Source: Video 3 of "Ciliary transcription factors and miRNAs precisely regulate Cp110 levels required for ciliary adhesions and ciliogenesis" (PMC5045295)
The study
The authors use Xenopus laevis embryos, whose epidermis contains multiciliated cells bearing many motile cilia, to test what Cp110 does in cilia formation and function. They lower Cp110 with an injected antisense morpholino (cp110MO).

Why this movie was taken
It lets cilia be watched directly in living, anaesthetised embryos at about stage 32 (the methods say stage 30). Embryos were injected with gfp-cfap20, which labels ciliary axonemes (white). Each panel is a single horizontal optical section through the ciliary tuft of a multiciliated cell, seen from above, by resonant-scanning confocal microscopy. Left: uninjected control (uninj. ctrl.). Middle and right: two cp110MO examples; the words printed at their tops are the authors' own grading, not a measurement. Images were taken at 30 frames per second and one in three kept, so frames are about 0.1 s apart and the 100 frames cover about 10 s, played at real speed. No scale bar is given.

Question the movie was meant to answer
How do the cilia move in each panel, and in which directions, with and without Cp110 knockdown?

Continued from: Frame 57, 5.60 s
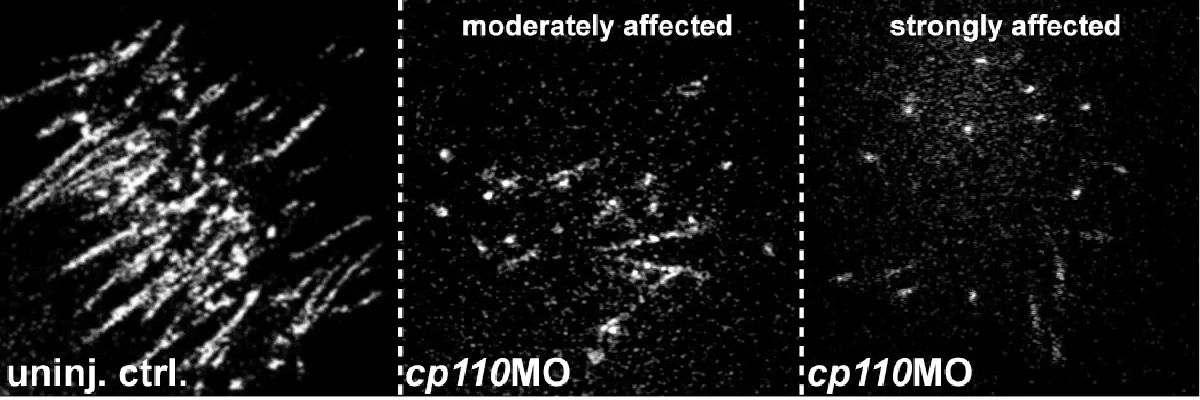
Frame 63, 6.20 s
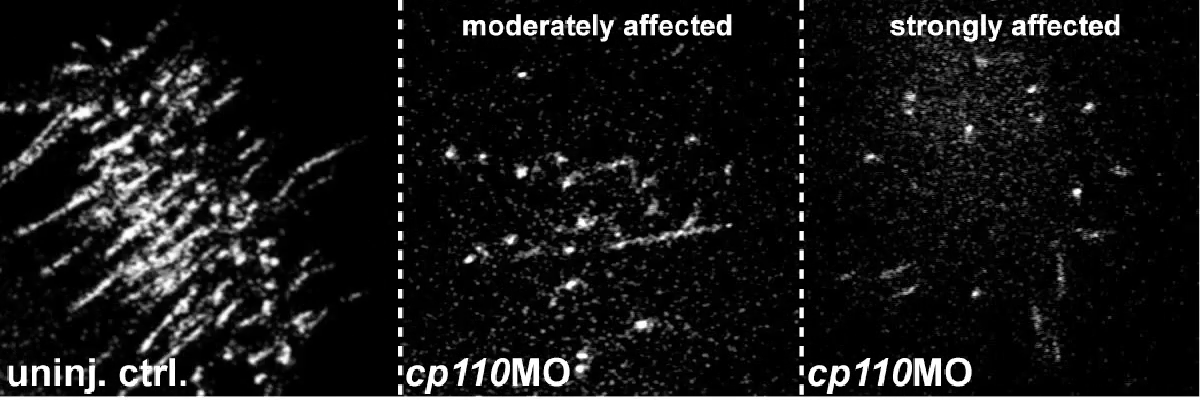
The moderately affected cell's neighbouring cilia beat in different planes and out of step. Below the tuft's centre, the lower of the two splayed axonemes lies flat at 5.80 s with at most a faint upper partner, both are extended at 5.90 s, the lower alone is long at 6.00 s, and by 6.20 s the upper position alone holds a long, shallow one. This repeated independence strengthens the case that they are two cilia not locked in phase. At 6.00 s a short, steeper piece lies just beyond the lower one's tip; it could be that cilium's bent end, but an edge cilium seen repeatedly at that place is as likely. An oblique axoneme extends on the opposite side of the tuft. Misoriented or loosely anchored basal bodies could account for the differing planes.

In the control cell, long, parallel cilia appear successively lower along one flank from 5.60 to 6.00 s, then mostly shorter pieces at 6.10 s. A metachronal wave could do this, but so could chance in so few undersampled frames.

The strongly affected cell's axonemes hold position, including both faint strands, so near-immotility stands.

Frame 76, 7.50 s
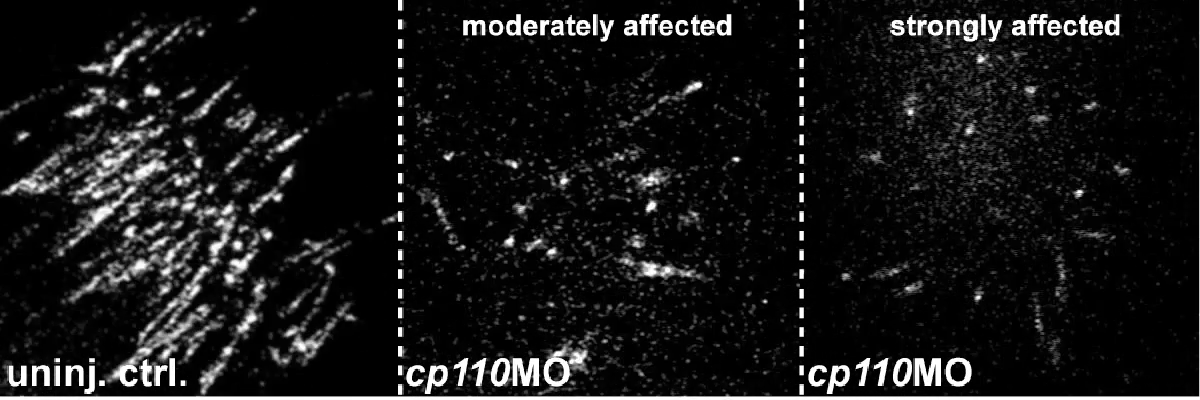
The moderately affected cell's motile cilia still bend in widely different planes, yet some keep repeatable stroke axes. An oblique axoneme reaching beyond one edge of the tuft at 6.40 s returns in nearly the same place and direction at 7.50 s. At that moment a steep axoneme lies at the opposite edge, also seen at 7.30 s, and a shallow one below the centre tilts the other way. Such repeatability suits basal bodies that hold fixed but mismatched orientations, and argues somewhat against very loose anchoring. Two close neighbours lie almost parallel at 7.30 s, so disorder is not complete. The splayed pair lies long at 6.90 s and its lower member at 7.00 s, yet at 7.10 s mostly spots remain, so a spot-like section is again a passing sampling of stroke stages.

In the control cell, long parallel cilia dominate the centre and lower flank at 7.10 s, then the upper flank at 7.30 s while the centre turns spot-like. Neighbours stay aligned; any wave and its direction remain unreadable.

The strongly affected cell's axonemes hold position after 7.5 s, both faint strands included, supporting near-immotility.

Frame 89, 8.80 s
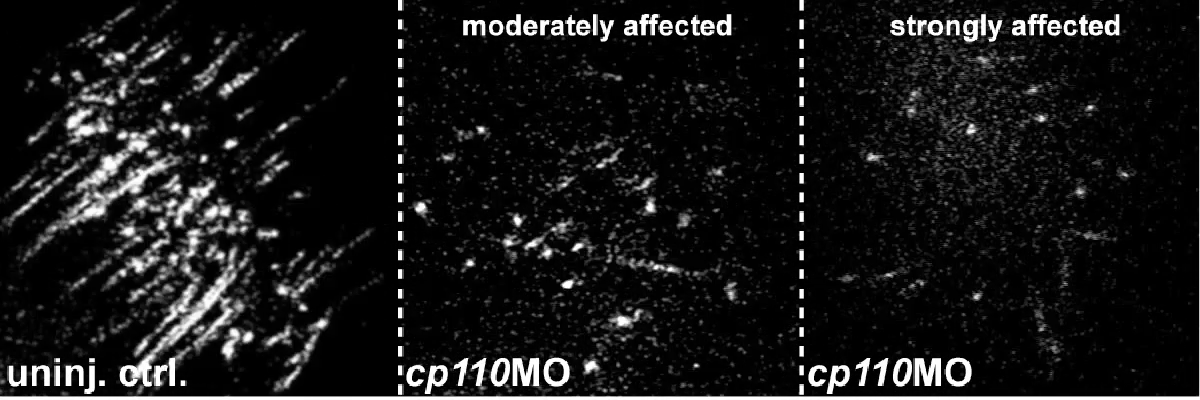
The control cell's cilia show patchy differences in stroke stage across the tuft. At 8.40 and 8.80 s, two sets of long, parallel axonemes, on the upper flank and toward the lower end, are separated by a band of steep, spot-like ones, whereas at 8.20 s mostly shorter, parallel segments run through much of the tuft. The central band partly consists of upright shafts that are always there. The pattern argues against tuft-wide synchrony; metachronal coordination could produce it, but so could cilia sampled independently.

The moderately affected cell's cilia keep beating along mismatched but repeatable axes. A long axoneme below the centre lies at the same angle at 7.70, 8.40 and 8.80 s, yet at 7.90 s one tilted the opposite way lies just above, probably its out-of-step neighbour. This again favours fixed, misaligned basal bodies over very loose ones. The mostly spot-like state at 8.60 s is brief.

The strongly affected cell's axonemes hold position; several, including the faint strands, vary in brightness without sweeping, so near-immotility stands.

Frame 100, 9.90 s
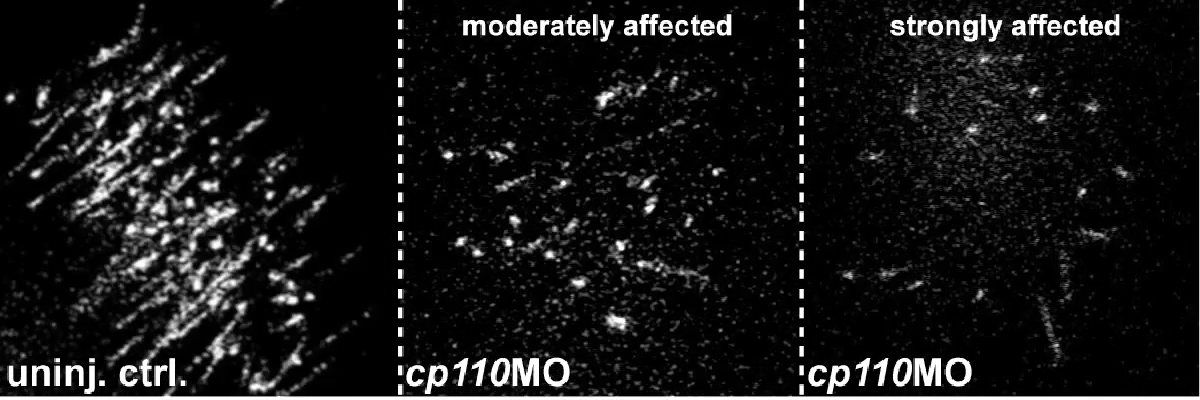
The moderately affected cell's neighbouring cilia keep appearing in turn along mismatched axes. Below the centre, a long axoneme tilts one way at 8.80 and 9.90 s and the opposite way at 9.00 and 9.70 s, with both orientations splayed side by side at 9.40 s. A steep axoneme then extends at one edge at 9.50 s, far off both. These recurring angles again favour fixed but misaligned basal bodies, although basal bodies are unlabelled.

The control cell's cilia remain nearly parallel with their neighbours. They turn spot-like through the centre at 9.20 s, lie long across much of the tuft at 9.50-9.70 s, and by 9.90 s lie flat toward both ends again.

The strongly affected cell's spots have held their arrangement for almost 10 s. Its outer faint strand, however, shifts sideways by about its own width during the last second, while the spots do not. So slow a lean is not a stroke; passive drag, weak residual dynein activity or drift through the section could cause it, and near-immotility stands.

Together, these cells suggest that Cp110 knockdown leaves fewer cilia in the section, with disordered or nearly absent beating. Beat frequency, effective-stroke direction, flow and the molecular cause remain undetermined.

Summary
Multiciliated cells drive fluid by dynein-powered bending of many cilia, normally aligned by co-oriented basal bodies. GFP-Cfap20 marks the axonemes.

From 0.00 to 9.90 s, the control cell's dense cilia rearranged at every step along the tuft's flanks but stayed nearly parallel to their neighbours, the shared axis turning by only about 10-15° along the tuft. Some thirty spots through its centre held their places in nearly every frame, probably upright proximal shafts of beating cilia. Patches of flat-lying cilia changed place, but over the whole movie adjacent axonemes lay flat together no more often than chance, so these frames do not show coupling.

The moderately affected morphant had fewer axonemes in the section. Many were motile, but they bent in differing planes: neighbours splayed at 1.20, 5.60 and 9.40 s, and some lay nearly at right angles at 1.80 and 4.40 s. About six spots never moved. Mostly spot-like states (4.20, 7.10, 8.60 s) were passing, not stops, and the empty image at 4.50 s is a gap in the recording.

The strongly affected morphant showed about seventeen scattered spots and short segments plus two faint strands. They kept their arrangement for almost 10 s, with slight tilts, brightness changes, slow sideways creep of the strands and a small shared drift, probably of the embryo, but no visible stroke.

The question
The movie answers the question partly. It shows clearly that control cilia beat back and forth along a locally shared axis (any consecutive frames, such as 0.00-0.10 s). Moderately affected cilia beat along divergent axes, often out of step (1.20-1.70, 5.40-6.20, 8.80-9.90 s). Strongly affected cilia barely move within this section (compare 0.00, 2.60 and 9.90 s). That section may pass near the cell surface, where even control shafts move little, so unseen tip motion cannot be excluded.

Frames 0.1 s apart undersample beats of roughly 10-30 Hz, so frequency, effective-stroke direction and metachronal waves cannot be read. Flow was not measured in these cells, but the same study's bead movie is labelled 229 µm/s in uninjected, 181 in control-morpholino and 14 in cp110MO embryos. One optical section cannot settle cilia number or length. With one cell per panel and no rescue, attributing the differences to Cp110 loss relies on other experiments.

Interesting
1. Moderately affected cilia return to the same mismatched angles (the oblique edge cilium at 6.40 and 7.50 s; the splayed pair below the centre, about 25° apart, throughout). Basal bodies may be stably docked but misoriented. In mouse cells CP110 is needed to anchor basal bodies to the membrane (PMC4909859). Moderate confidence, since individual cilia cannot be tracked with certainty. Test: label basal bodies, rootlets and apical actin after live imaging, and attempt Cp110 rescue.

2. Control cilia share an axis but show no shared timing at this sampling, although the authors describe metachronal synchrony in side view. Phase order may be lost between frames 0.1 s apart and within each scan, or alignment may matter more here than phase locking. Low confidence. Test: image at several hundred frames per second, map phase, and vary fluid viscosity.

3. The strongly affected cell's inner strand creeps sideways by about its own width over the first 5-6 s, and the outer one does so in the last second, while the spots stay put. Passive drag, residual dynein activity or drift through the section could explain this. Low confidence. Test: track beads, image volumes rapidly, inhibit dynein, and examine the central pair and dynein arms by electron microscopy.

